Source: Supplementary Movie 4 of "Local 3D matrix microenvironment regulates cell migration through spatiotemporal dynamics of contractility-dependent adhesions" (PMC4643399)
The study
The authors polymerise rat-tail type I collagen (3 mg/ml) at different temperatures to make 3D gels of differing architecture, then film human fibroblasts inside them to study cell-matrix adhesions and migration.

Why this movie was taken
It is part of the basic description of how untreated fibroblasts behave in the different gels. This gel, called FB4 ("fibrillar bundled"), was set at 4 °C without cells; cells were then added and allowed to invade for 48 h before imaging. The fibroblast (human foreskin fibroblasts are the cells used for this part of the study) expresses EGFP-Lifeact, which labels F-actin. Left panel: EGFP-Lifeact alone in greyscale. Right panel: the same field merged, with Lifeact in green and fluorescently labelled collagen in red. Live spinning-disk confocal imaging, 30 s between frames, 45 min in total. No clock or scale bar is visible in the frames supplied.

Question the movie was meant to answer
How do the cell's edge and body behave over time in this gel, and how do the cell and the surrounding collagen fibres move relative to each other?

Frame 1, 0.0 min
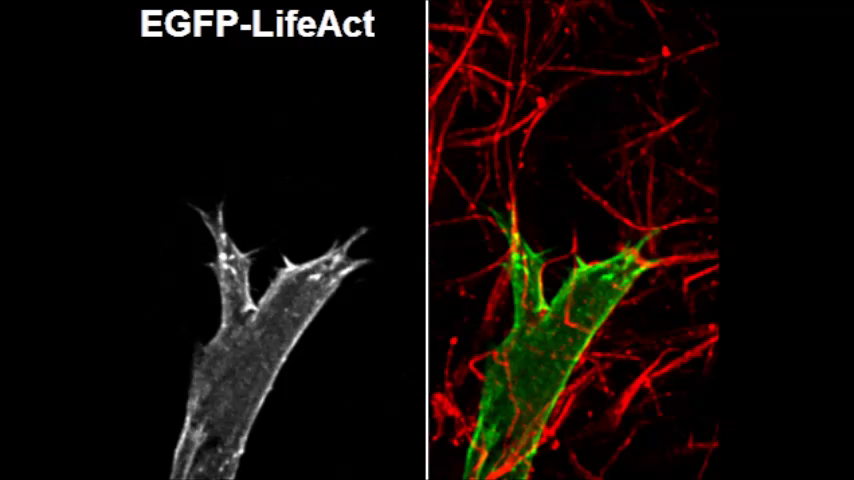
This fibroblast is gripping a sparse network of thick collagen bundles with a forked end, probably its front, while the rest of the cell runs out of view. Setting collagen at 4 °C gives long, bundled fibrils with wide pores, so the cell finds adhesive track only along discrete fibres. Fibroblasts generally advance by polymerising actin at the tip, clamping integrin adhesions onto collagen, and pulling with myosin II; if the grip holds, force reaches the fibres and can drag them toward the cell. The movie will test how steadily the edge extends, whether the body follows, and whether the collagen moves with them.

At this moment the cell has committed to two arms, each ending in thin Lifeact-rich spikes rather than a broad lamellipodium. The left arm's tip lies along a long fibre, and the right arm's tip meets fibres that converge on it. Bright F-actin patches just behind both tips are probably sites of adhesion, though no adhesion marker is present. F-actin also lines the smooth flanks and the cleft between the arms, consistent with a cortex under tension. Kinked fibres cross the body in projection, and may reflect earlier pulling, but one frame cannot show force or direction of travel.

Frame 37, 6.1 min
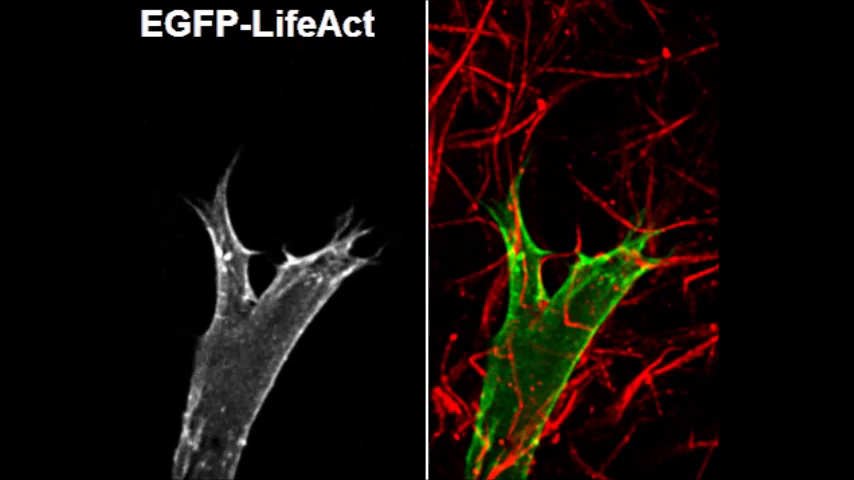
The fibroblast is extending its left arm well ahead of its body while already starting to draw collagen inward. One Lifeact-rich spike at that tip lengthens progressively, veering off the thick fibre by about 3 minutes to reach the free end of a beaded one; its sister spike gains little. Actin polymerisation probably drives this, with the collagen offering adhesive track.

Behind the tip, the arm's inner edge fills into a smooth, F-actin-lined arc running down to a side spike on the fibre that bridges the two arms. Such concave edges usually mean contractile cortex strung between adhesions. The clustered actin patches there shrink to essentially one bright spot, suggesting some were transient actin assemblies rather than lasting adhesions, as I first proposed.

The right arm sprouts more spikes and fine actin strands but advances little. The cleft and the fibres beside and beneath the body creep forward by roughly a tenth of the tip's gain, while the beaded fibre shifts back toward the cell. The sharp bend over the right arm holds its place. This slow convergence is what myosin-driven traction would produce, though force is not measured.

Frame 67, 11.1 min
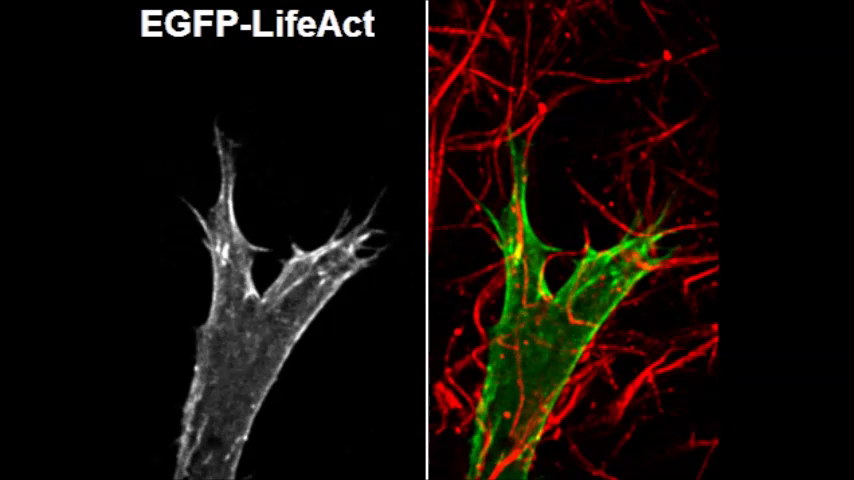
The fibroblast keeps advancing its left arm, now choosing between tracks. The leading spike forks, then the outer branch outgrows its partner, shifting the tip from the beaded fibre to a neighbouring strand. Actin polymerisation probably continues in both branches, with grip deciding how far each reaches. Behind it, the spike thickens into a shaft, so protrusion is becoming arm.

The bright F-actin spot in that arm stays put as the tip moves on and develops into short streaks along the fibre. That revives an adhesion-linked actin bundle as a reading, weakening my view of these patches as merely transient. The right arm also sends out a longer spike, and its shaft fills forward behind it.

The collagen now converges faster: the sharp bend in the fibre over the right arm relaxes into a curve, fibres ahead shift rearward, and those beside and beneath the body shift forward by about a fifth of the tip's gain, more than the cleft itself moves. The beaded fibre's free end, which the inner branch touches, is drawn back about twice as far as other fibres ahead. This suggests myosin-driven traction, though gel relaxation could contribute.

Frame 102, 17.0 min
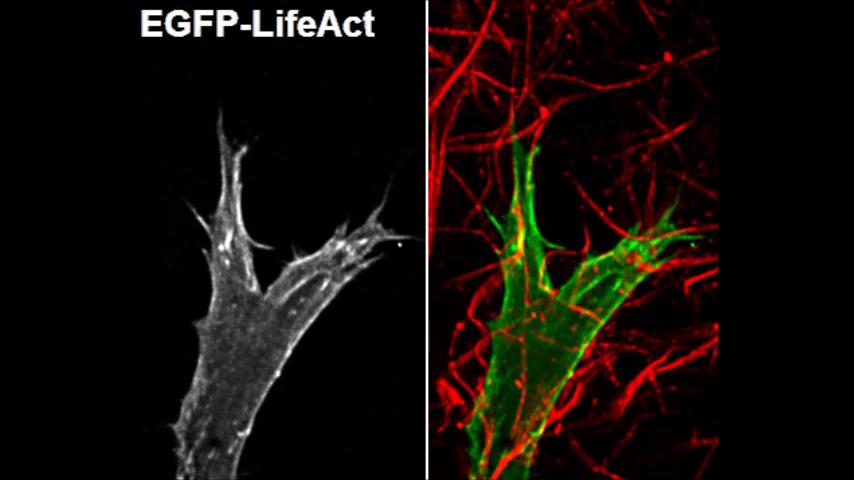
The fibroblast is holding two tracks with its left arm while its right arm makes the larger advance. The left arm's outer spike gains a little by about 12 minutes, then holds; a second prong emerges from the arm's inner side around 14 to 16 minutes and climbs the beaded fibre that the earlier inner branch had touched. The right arm fills forward and its outermost spike extends about twice as far as the left tip does; a second, forward spike peaks near 14 minutes and then shortens. F-actin cables behind them now run lengthwise toward the body, which could carry myosin tension to the anchored tip.

The fibroblast's traction looks more convincing. Fibres ahead of the left arm move back, those beside the body move forward, and more distant ones barely shift, arguing against drift or general gel relaxation. The bent fibre crossing the right arm straightens further and its bend moves forward.

A collagen-positive spot overlying the body travels steadily forward past a slow-moving fibre, perhaps internalised collagen or a fragment carried on the surface. The cleft advances only slightly.

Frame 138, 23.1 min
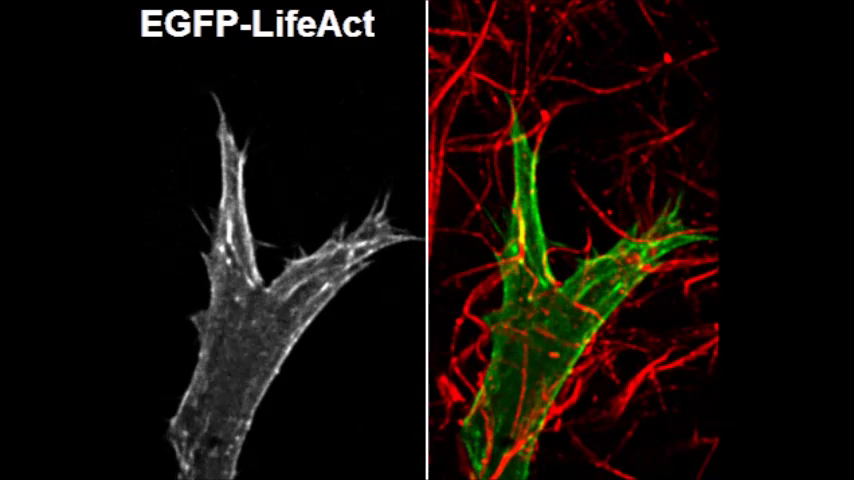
The fibroblast is consolidating its two-track grip: F-actin fills the gap between the left arm's prongs, merging them into one tapered shaft while the outer tip lengthens modestly. The outer and inner side spikes thin, so protrusion is being concentrated at the tip. In the right arm, the leading spike reaches the edge of view and broadens along a fibre as its lower prong is absorbed. Both arms carry lengthwise F-actin cables, probably contractile bundles strung between tip adhesions and body.

The clearest matrix change lies at the base of the left arm, where a nearly straight fibre bends sharply between about 18 and 20 minutes, and the kink then deepens. Its lower end, marked by an F-actin spot, moves toward the arm and the end-to-end span shortens by about a fifth, so the fibre is buckling, probably under local pull; release of one attachment could have triggered it. The cleft moves forward over a third as far as the left tip gains, carrying the collagen attached at its base, so the front of the body is now following. Farther back, the left flank spreads outward from about 18 minutes.

The collagen-positive spot, after creeping forward, swings sideways away from its neighbouring fibre after 21 minutes. That independence favours a mobile fragment or internalised cargo.

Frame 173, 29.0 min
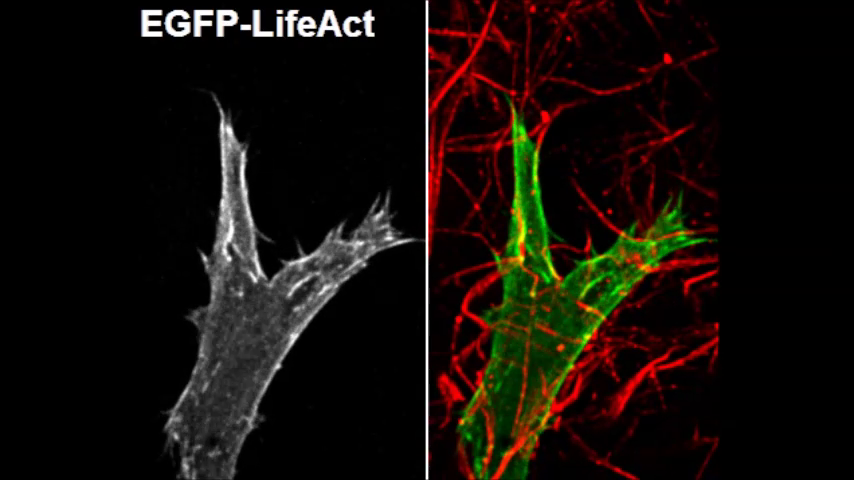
The fibroblast has stalled at its leading tip while the front of its body catches up and the actin behind the tip reorganises. The left arm's tip stays where it was on its fibre, with only a faint hair-like extension by 29 minutes, but F-actin fills the tapered end behind it. The cleft advances about as far as in the previous six minutes, and collagen at its base moves with it, so body advance need not coincide with tip growth.

At the base of the left arm, separate F-actin spots and streaks join into a wavy line beside the thick fibre, ending where the kinked segment begins; a second strand links it toward the cleft. The kinked segment carries no visible actin line, only a spot at its lower end. This supports an adhesion-linked bundle better than a transient patch. In the right arm, the long cables become shorter and more curved while the tip fans into several short spikes, suggesting that internal tension is being redistributed.

The left rear flank spreads farther and small spikes and streaks appear along both rear flanks late on, though a slight focus shift could contribute. The kink deepens slightly, while fibres ahead of the cell stop moving back, so traction and matrix resistance are probably nearing balance there.

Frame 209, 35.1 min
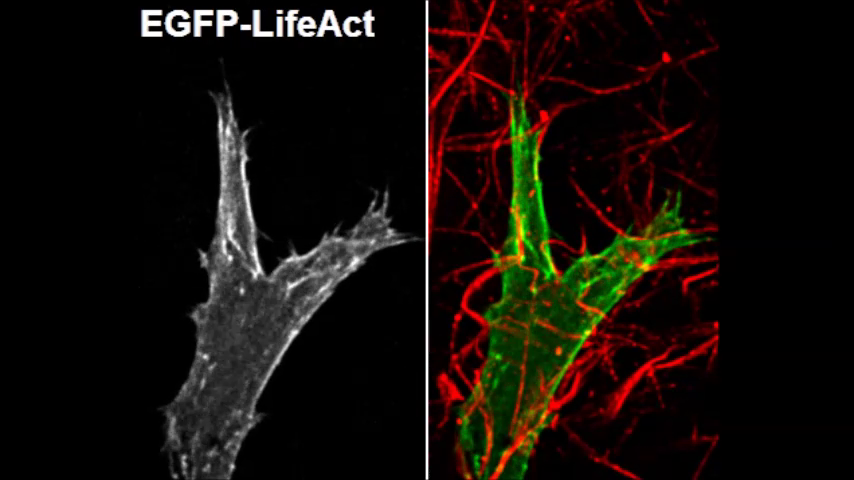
The fibroblast resumes protrusion at its left arm after the stall. From about 31 minutes the tip splays into paired spikes, F-actin fills in behind them, and by 35 minutes a fine inner spike reaches well past the older outer one, toward the fibres converging ahead. The pause was therefore temporary. Actin polymerisation is probably testing new collagen before the shaft follows.

Behind the tip, the bright wavy bundle at the arm's base dims and breaks up while finer lengthwise cables fill the shaft; actin there is probably being remodelled, perhaps redistributing tension toward the advancing end. The right arm holds its fan of spikes without net gain, though its internal strands straighten lengthwise again. A small rounded bulge swells on the left flank around 32 minutes, beside the curved fibre, and then partly subsides.

The cleft and the collagen at its base still creep forward together, about a sixth as far as the new spike reaches, and the kink sharpens slightly. Fibres ahead are not drawn back further and the collagen-positive spot only jiggles. Renewed tip growth therefore comes with slow front-body advance but little new pulling on the matrix ahead.

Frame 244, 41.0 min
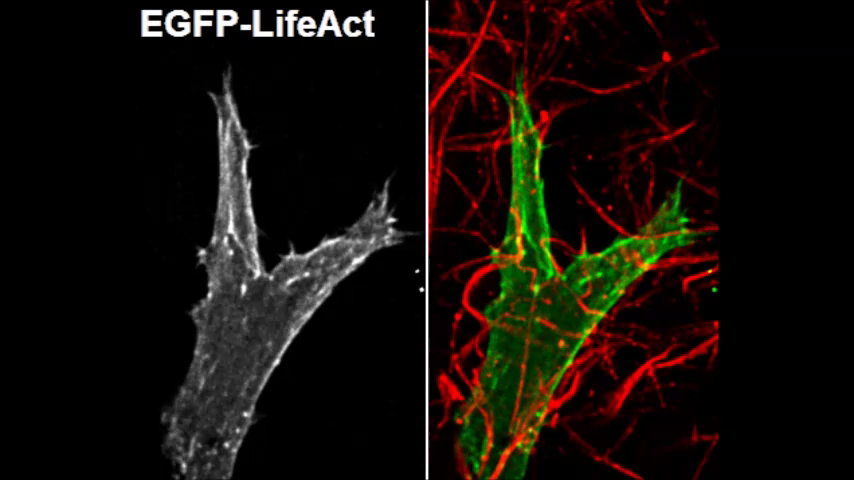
The fibroblast is turning its newest probes into firmer protrusions rather than gaining ground. At the left arm, F-actin fills the fine inner spike by about 37 minutes, and the spike then broadens at its base into a tapered prong without reaching farther. The outer spike persists beside it. Actin has probably built up behind a held tip, as when this shaft formed earlier.

In the right arm, two neighbouring spikes draw together at about 37 minutes; a single longer one then reaches forward while F-actin fills in around its base. The arm's lengthwise cables meanwhile break into shorter pieces, suggesting local tension is being remodelled. The strand linking the left arm's base to the cleft survives, so the earlier break-up there was only partial.

Some fibres crossing the front of the body and right arm change their curvature slightly, probably under local pulling, though a small focus change could contribute. The cleft's forward creep nearly ends, and the flanks and surrounding network stay put, so tip, body front and collagen have all slowed together.

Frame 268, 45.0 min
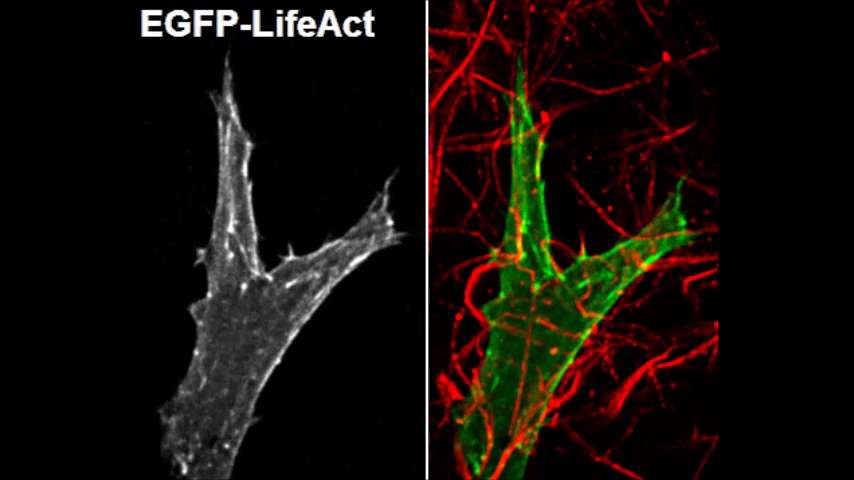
The fibroblast ends the movie still extending its edge while its body stays put. At the left arm, the filled prong holds position until about 43 minutes, then sends a fine spike farther into the converging fibres, mostly in the last minute or so; the older outer spike does not follow. This again fits actin polymerisation from a held base. In the right arm, one forward spike lengthens slightly as the outermost one shortens, so gain and loss nearly cancel. The F-actin strand from the left arm's base to the cleft thins, so that bundle is still turning over.

On the left flank, a small spiky bulge becomes a pointed, F-actin-edged web beside the curved fibre, probably a side attachment.

The collagen-positive spot shifts sideways and slightly rearward between about 42 and 44 minutes while neighbouring fibres stay still, further favouring mobile cargo or a loose fragment. Over 45 minutes, tip advance has come in bursts; the cleft has moved forward about a fifth as far, together with its collagen, and fibres have converged on the cell front mainly in the first 23 minutes without springing back.

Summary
This fibroblast moves through sparse collagen bundles by sending actin-rich spikes along fibres, filling them into shafts, and probably pulling on the matrix with myosin II. From 0 to 11 min the left arm extended fastest, reaching first a beaded fibre and then a neighbouring strand. A second prong climbed the beaded fibre around 14–16 min, and by 23 min F-actin had filled the gap between them. The tip stalled from about 23 to 30 min, splayed and resumed from about 31 min, and sent out another fine spike just before 45 min. The right arm advanced too, its shaft about half as far as the left arm's and mostly in the first 17 min; its outermost spike reached the edge of view by about 23 min and shortened late.

The body was not static. The cleft crept forward through about 37 min, in all roughly a fifth as far as the left tip, including during the tip's stall. Fibres beside and under the body shifted forward by about a tenth of the tip's advance and fibres ahead moved back, from the first minutes and mostly by 23 min. These displacements largely persisted.

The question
The movie answers much of this. The leading edge advances in bursts through narrow spikes that consolidate, clearly seen at 0, 11.1, 23.1, 35.1 and 45.0 min. The front of the body follows slowly; because collagen attached at the cleft moves forward with it, simple filling-in is unlikely to be the whole explanation, but the rear is out of view, so translocation of the whole cell is unproven. Cell and collagen do not simply slide past each other: between 0 and 23.1 min, fibres ahead move back and those around the front of the body move forward, converging near the arm base, while distant fibres hardly move. The free end of the beaded fibre, along which the left arm grows, is drawn back more than twice as far as other fibres ahead. Later tip growth, from 35.1 to 45.0 min, occurs with little further collagen movement. Force was not measured.

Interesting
First, a fibre at the left arm's base kinks sharply around 18–20 min as its two ends draw together. F-actin marks its ends, not the kinked segment itself. This could be a local contractile site that buckles collagen and keeps it deformed. I am confident of the kink, moderately of the cause. In another gel of the same study, the authors' caption reports that blebbistatin relaxed the matrix, with more protrusion and less body movement. Imaging paxillin and myosin II here, then adding blebbistatin or cutting the actin between the ends by laser, would show whether this fibre recoils.

Second, a collagen-positive spot over the body moves forward, then sideways, independently of nearby fibres. It may be internalised collagen or a surface fragment; I cannot tell which. Z-stacks with membrane and lysosomal markers, plus quenching of extracellular dye, would separate these.

Third, paired prongs on adjacent fibres merge into one shaft, suggesting that the cell bridges tracks before committing. The filling is clear, the purpose a guess. Patterned parallel fibres of varied spacing, with Arp2/3 or formin inhibition, could test whether bridging depends on spacing and which actin nucleator fills the gap.

